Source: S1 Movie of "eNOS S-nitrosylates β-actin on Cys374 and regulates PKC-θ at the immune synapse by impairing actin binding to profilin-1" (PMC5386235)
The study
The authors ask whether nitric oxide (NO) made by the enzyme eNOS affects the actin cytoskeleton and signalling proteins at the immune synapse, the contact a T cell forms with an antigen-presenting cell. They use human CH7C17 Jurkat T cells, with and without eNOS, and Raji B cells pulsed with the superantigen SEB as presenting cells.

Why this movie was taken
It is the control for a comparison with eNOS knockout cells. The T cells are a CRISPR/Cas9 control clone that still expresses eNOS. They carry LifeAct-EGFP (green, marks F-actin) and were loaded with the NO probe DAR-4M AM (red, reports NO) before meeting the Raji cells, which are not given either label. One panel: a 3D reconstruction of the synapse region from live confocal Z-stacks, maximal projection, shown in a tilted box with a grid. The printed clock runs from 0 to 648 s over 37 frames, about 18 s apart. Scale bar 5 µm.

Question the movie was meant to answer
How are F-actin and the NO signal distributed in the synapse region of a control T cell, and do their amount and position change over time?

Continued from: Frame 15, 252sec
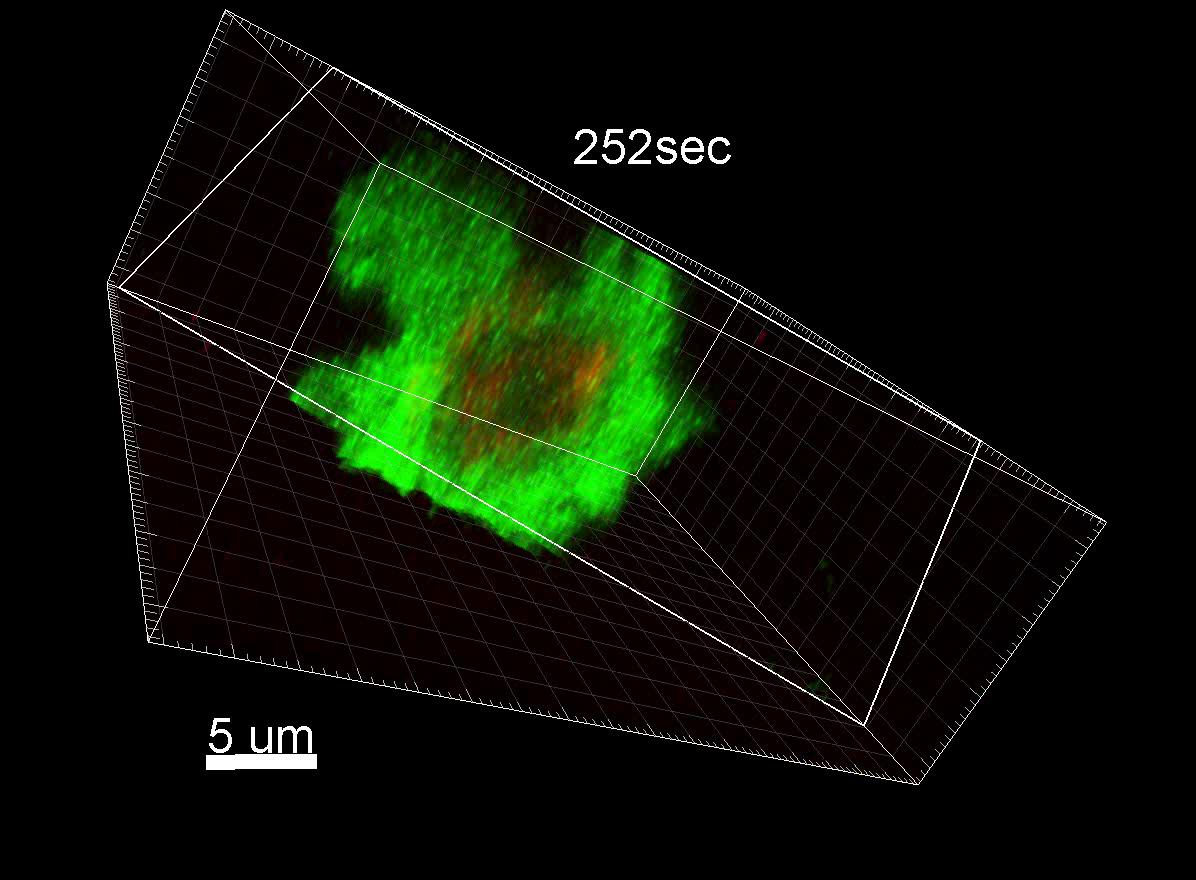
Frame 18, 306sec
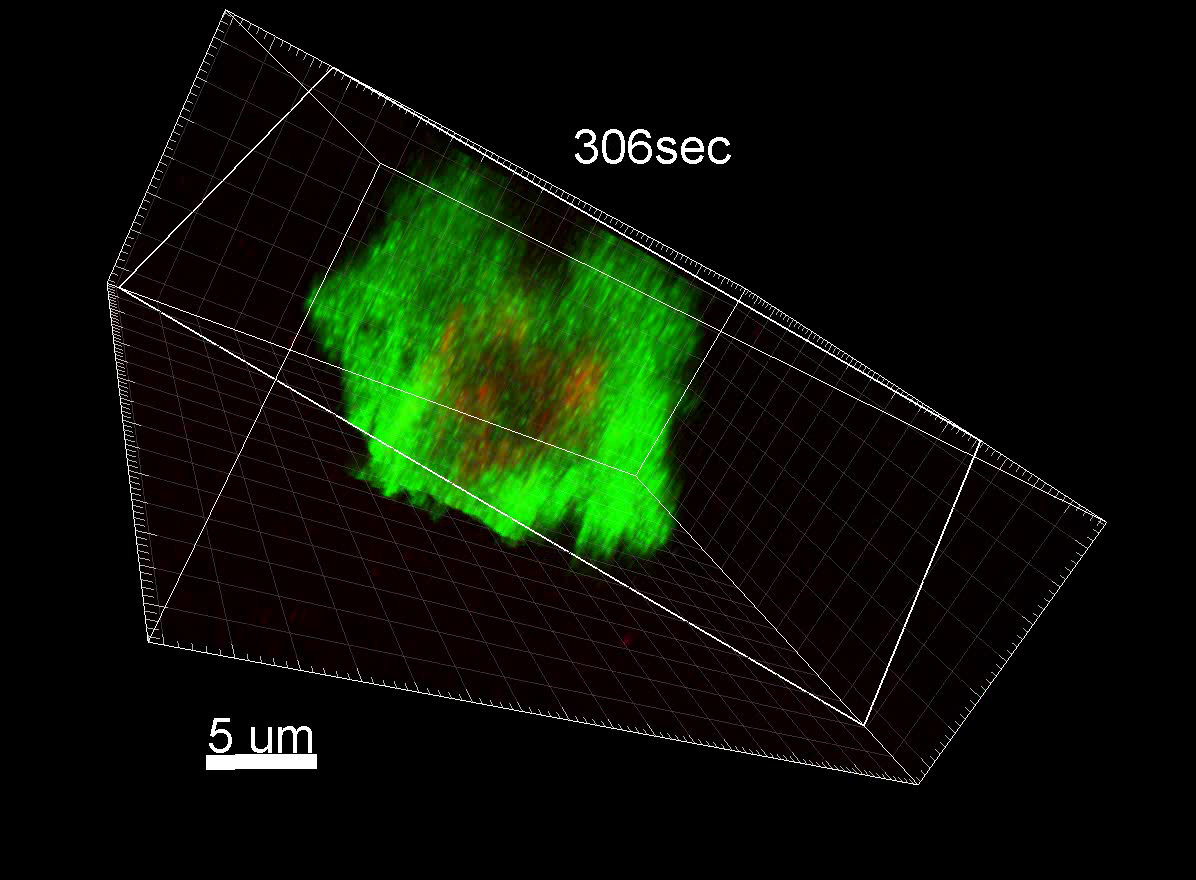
The T cell is closing its deepest notch and smoothing its outline by moving protrusive activity around the margin, without net spreading: its actin-rich region stays about 18-19 µm wide. The border above the notch and the lobe below it grow toward each other, and by 288 s only a narrow cleft separates them. The lobe becomes dense with F-actin, then by 306 s its outer part withdraws 1.5-2 µm and the cleft is gone, leaving a nearly continuous flank. Opposite, the pointed lobe withdraws while a new dense one extends about 2 µm from the neighbouring corner, with a cleft opening beside it. Arp2/3-driven growth at new sites, with retraction or folding back of older lobes, could explain this.

The horseshoe still has its faint side, so the control cell holds a stable overall layout despite an edge that turns over in tens of seconds. The NO signal keeps its broken ring inside the actin, including the persistent patch, which dims briefly at 270 s and recovers. The total gains about another 10%. Since 126 s it has risen by roughly a third while imaged area and F-actin hardly changed, so slow NO accumulation is plausible, though labelled organelles moving into the volume would look the same. Nothing here resembles a sudden burst.

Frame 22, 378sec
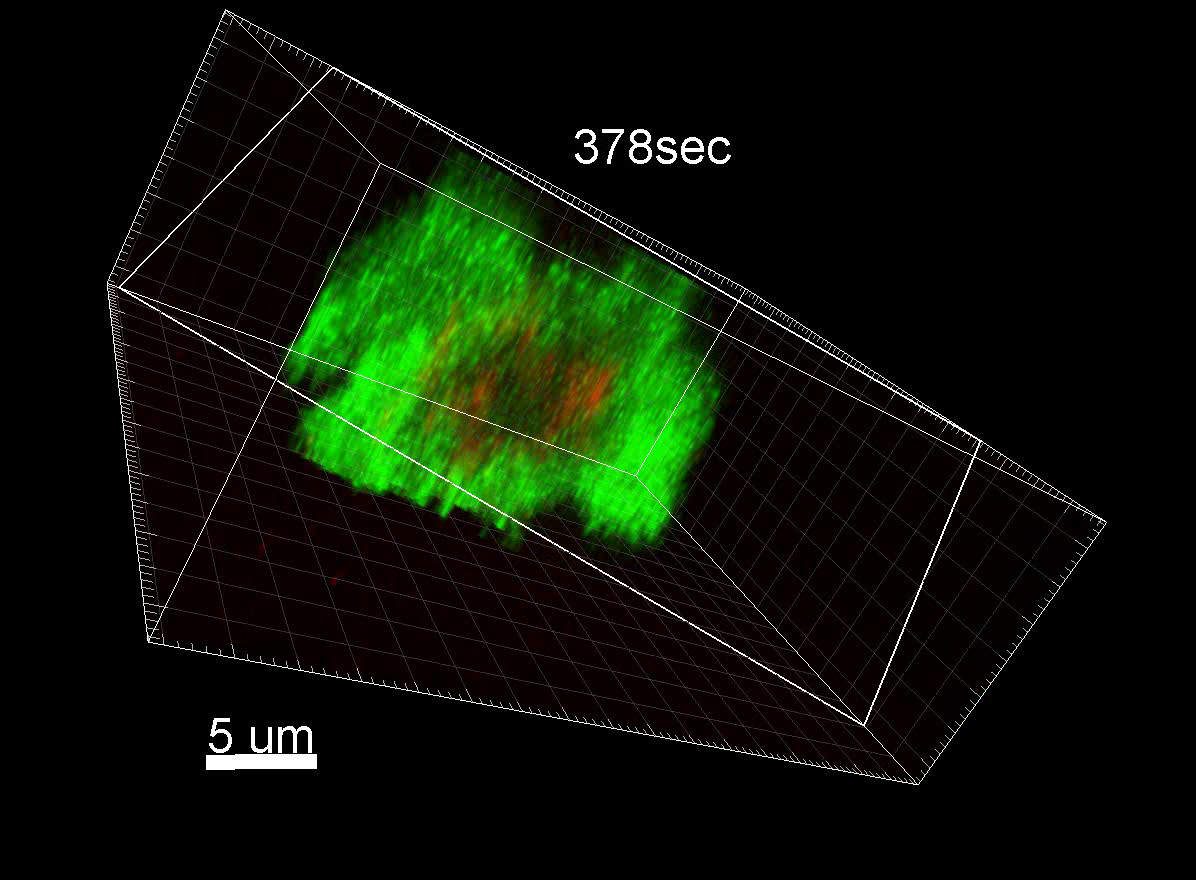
The T cell resumes spreading and draws its actin horseshoe closer to a ring, weakening my reading at 306 s that the layout was fixed. The flank that had looked smooth splits again by 324-342 s, when a notch reopens beneath its upper lobe. The border below then pushes out about 3 µm, mostly after 342 s, as a dense F-actin sheet that leaves only a narrow cleft by 378 s. The opposite flank bulges late, taking the region to nearly 20 µm. F-actin also partly fills the faint side between the arms. Meanwhile, the margin between the two lower lobes thins to short spikes and its cleft widens. Arp2/3-driven growth beside local disassembly or retraction fits this, though tilting could help close the faint side.

The NO signal keeps its broken ring and dim core. Its persistent patch stands out more against the actin's inner edge, but with no clear total rise, local concentration or less overlying actin is likelier than new synthesis.

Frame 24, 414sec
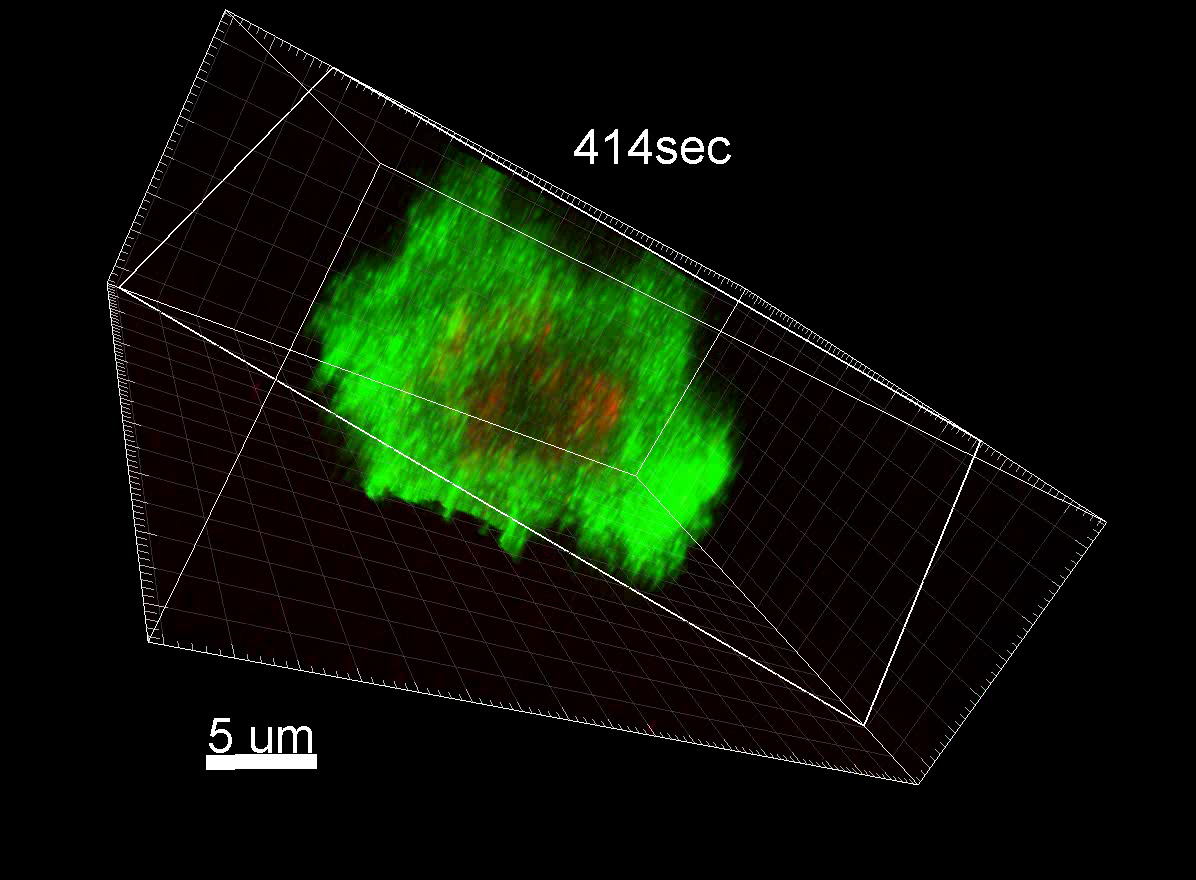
The T cell is shifting its actin outgrowth from one flank to the opposite one. The sheet that spread by 378 s pulls back 2-3 µm, and the cleft above it disappears by 396 s as the neighbouring edges merge. Meanwhile the opposite lower lobe pushes out about 2 µm in two steps and becomes the densest F-actin in the cell, while the border above it draws in, leaving a notch. The cell body shifts less than these edges, so drift alone can't explain the change; Arp2/3-driven growth opposite myosin-driven retraction or disassembly fits better. The cleft between the lower lobes narrows, then largely fills by 414 s, making that margin more continuous, but the far side stays thin. The region remains nearly 20 µm wide, with slightly more area and F-actin, so the cell keeps the spreading gained by 378 s while relocating its edge.

The NO signal keeps its broken ring around a dim core and moves only about 0.7 µm toward the growing lobe, probably carried with the cell. Its persistent patch does not brighten as the nearby actin builds up, so this local growth has no matching rise in the NO signal.

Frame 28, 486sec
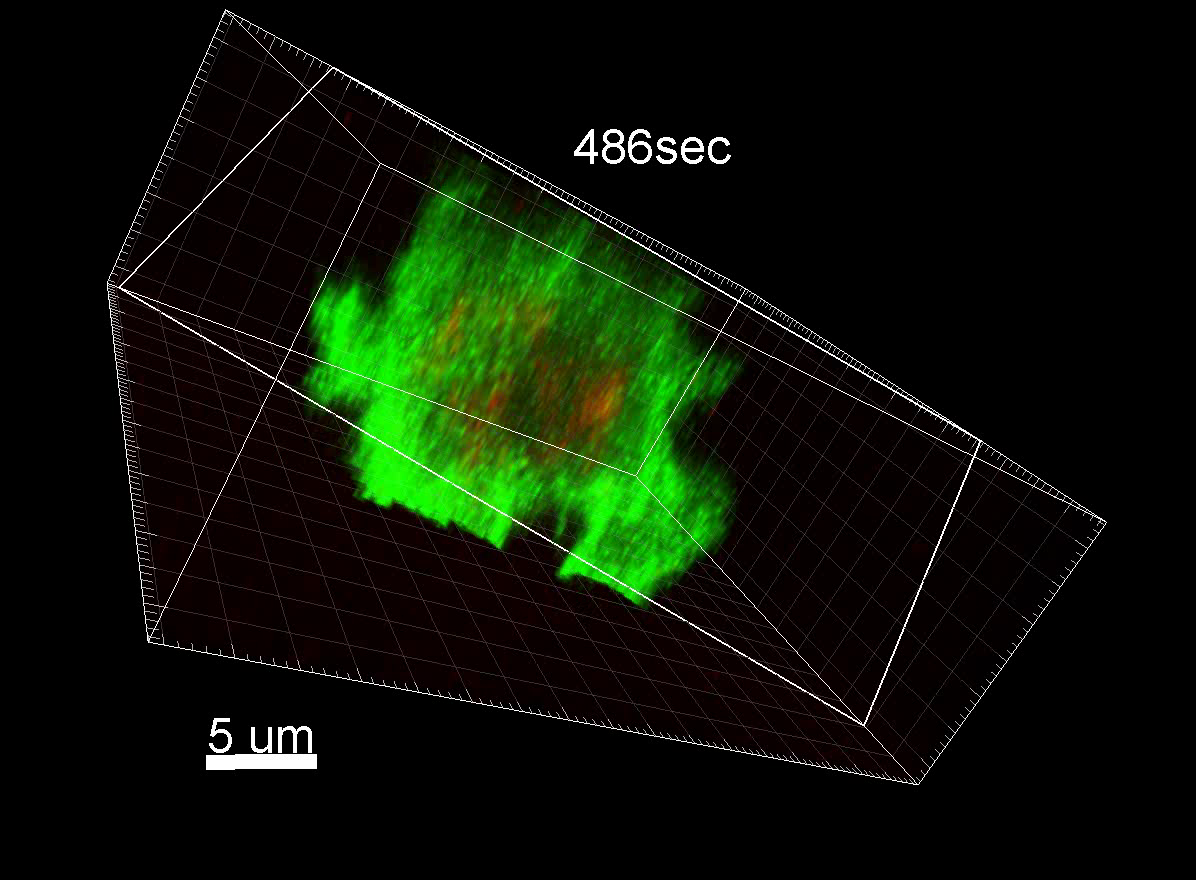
The T cell is breaking its actin margin into separate lobes while keeping its body in place. Its reach peaks at about 21 µm at 450 s, when its imaged area is the largest so far, then returns to nearly 20 µm. The cleft between the lower lobes begins to reopen at 432 s; a few actin fingers bridge it at 450 s, then disappear as a clear gap forms. The margin that looked more continuous at 414 s was therefore only briefly joined. The dense lobe beside it loses its bright F-actin by 432 s, then broadens and reaches about 1 µm further down. On the opposite flank, a narrow lobe pushes out 1-1.5 µm by 450 s, then thickens and partly withdraws. By 486 s, another protrusion stands out above the broad lobe, with a deep notch between them. Local Arp2/3-driven growth between sites of disassembly or myosin-driven retraction probably produces this scalloped edge.

The NO signal barely moves: its broken ring and persistent patch remain. The patch overlaps F-actin slightly more by 486 s, without clear brightening, so edge turnover still has no matching NO change.

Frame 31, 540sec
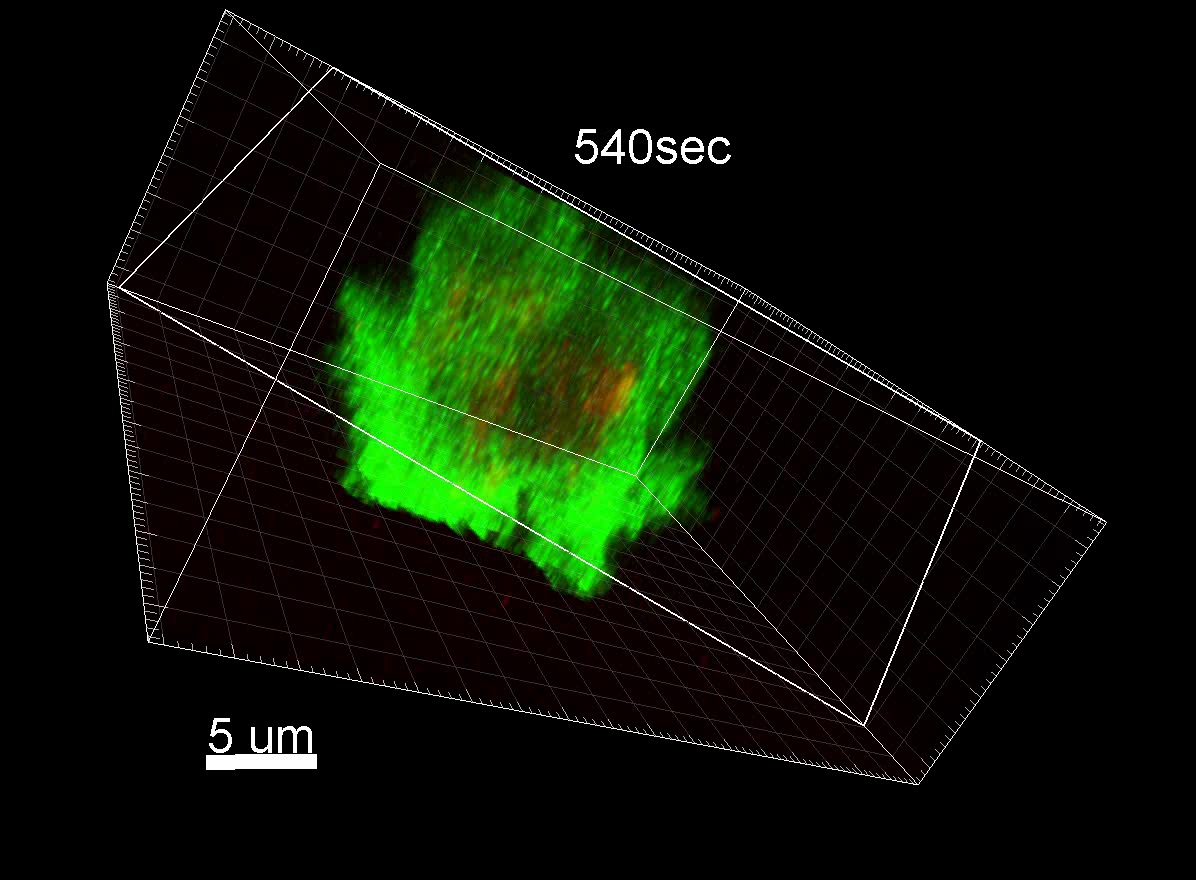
The T cell is pulling in its lobes and packing its F-actin into a compact, nearly continuous band, reversing the break-up seen by 486 s. Its region narrows from nearly 20 µm to about 17.5 µm. The cleft between the lower lobes narrows at 504 s and largely fills by 522 s, as the broad lobe draws 2-3 µm toward its neighbour and leaves a small side spike. Along the same flank, the upper protrusion folds against the cell by 522 s and merges by 540 s. Opposite, the narrow lobe withdraws about 1 µm while the corner below it fills out. F-actin brightens along this lower margin, so retraction or folding, probably with myosin pulling, may concentrate existing filaments as well as new polymerisation adding to them. The far side stays thin.

The main NO patch shifts about 1 µm toward the flank and now overlaps more F-actin at the actin's inner edge. The signal on the other side holds its level, and from 522 s a small spot reaches into the dense lower margin. The broken ring thus begins to separate into groups while the total stays nearly level, which favours redistribution over a burst of synthesis.

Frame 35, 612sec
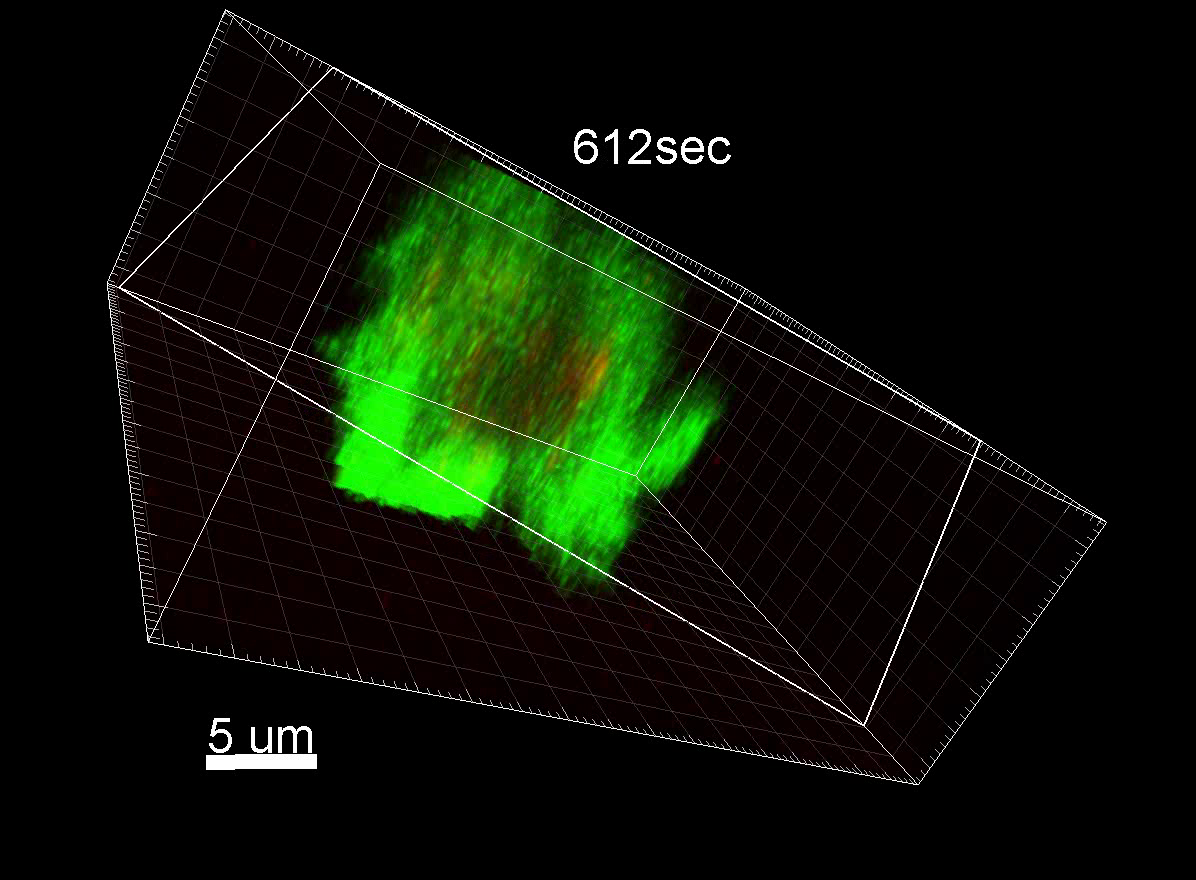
The T cell is splitting its actin band again and concentrating F-actin at separate sites, so the compaction at 540 s was brief. The cleft between the lower lobes reopens by 558 s, widens by 576 s and then persists. F-actin beside it packs into a dense, sharp-edged block, while the neighbouring lobe becomes broader and fainter. On that lobe's flank, the small side spike grows 2-3 µm along the cell from 576 s and fills with F-actin, forming a separate paddle by 612 s. Arp2/3-driven growth probably builds it, although unfolding could contribute.

The upper body shifts sideways by 1.5-2 µm: the flank above the paddle draws in while the opposite one bulges and absorbs its narrow lobe's shoulder. Tilting or body movement could explain this as well as edge growth and retraction.

The main NO patch moves only about 1 µm the same way, probably carried along, and becomes narrower and slightly dimmer. The actin build-up again has no matching NO rise.

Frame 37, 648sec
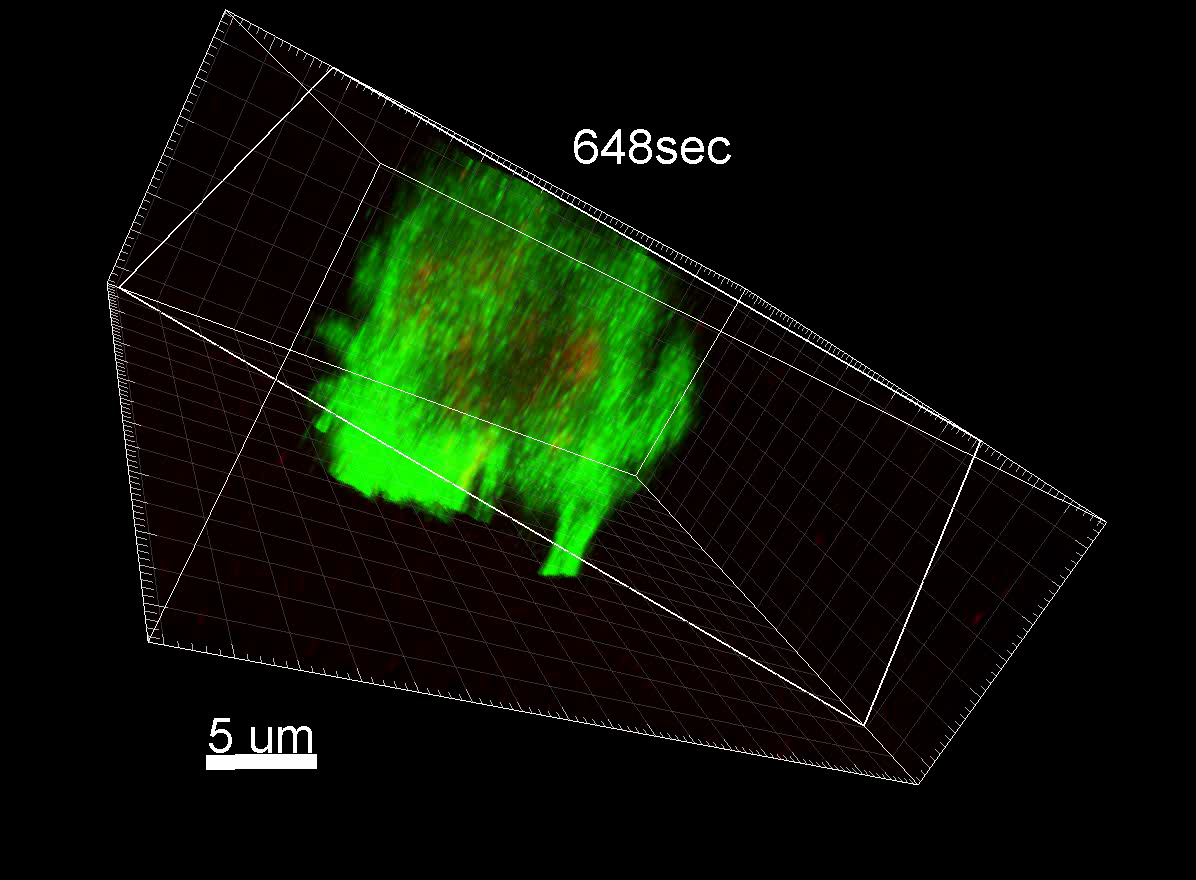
The T cell draws in one lower lobe and leaves a thick actin stalk behind, while its neighbour stays packed with F-actin. The lobe narrows from about 5 to 1.6 µm as its tip shortens only about 1 µm, so withdrawal around a bundled, perhaps anchored strand is likelier than new outgrowth. The stalk's straight end may be the limit of the imaged stack. The paddle folds against the flank by 630 s and largely merges into it, while small spikes emerge opposite. Myosin-driven retraction alongside local polymerisation could explain this.

The main NO patch stays in the actin-poor centre, rounder and a little dimmer. Elsewhere NO signal overlaps F-actin, including a streak that becomes clearer inside the dense lobe beside the cleft. The separation of NO from actin, sharpest around 108-126 s, has therefore weakened, probably through redistribution and thicker actin over the interior.

Over 648 s, this control cell keeps an actin-rich, constantly remodelled margin around a mostly internal NO signal. That signal rises nearly threefold from its low at 18 s to about 306 s, part of it after spreading had slowed, then stays near a plateau. This is gradual accumulation or entry of labelled material, not a sudden burst. Whether eNOS shapes the actin pattern needs the knockout comparison.

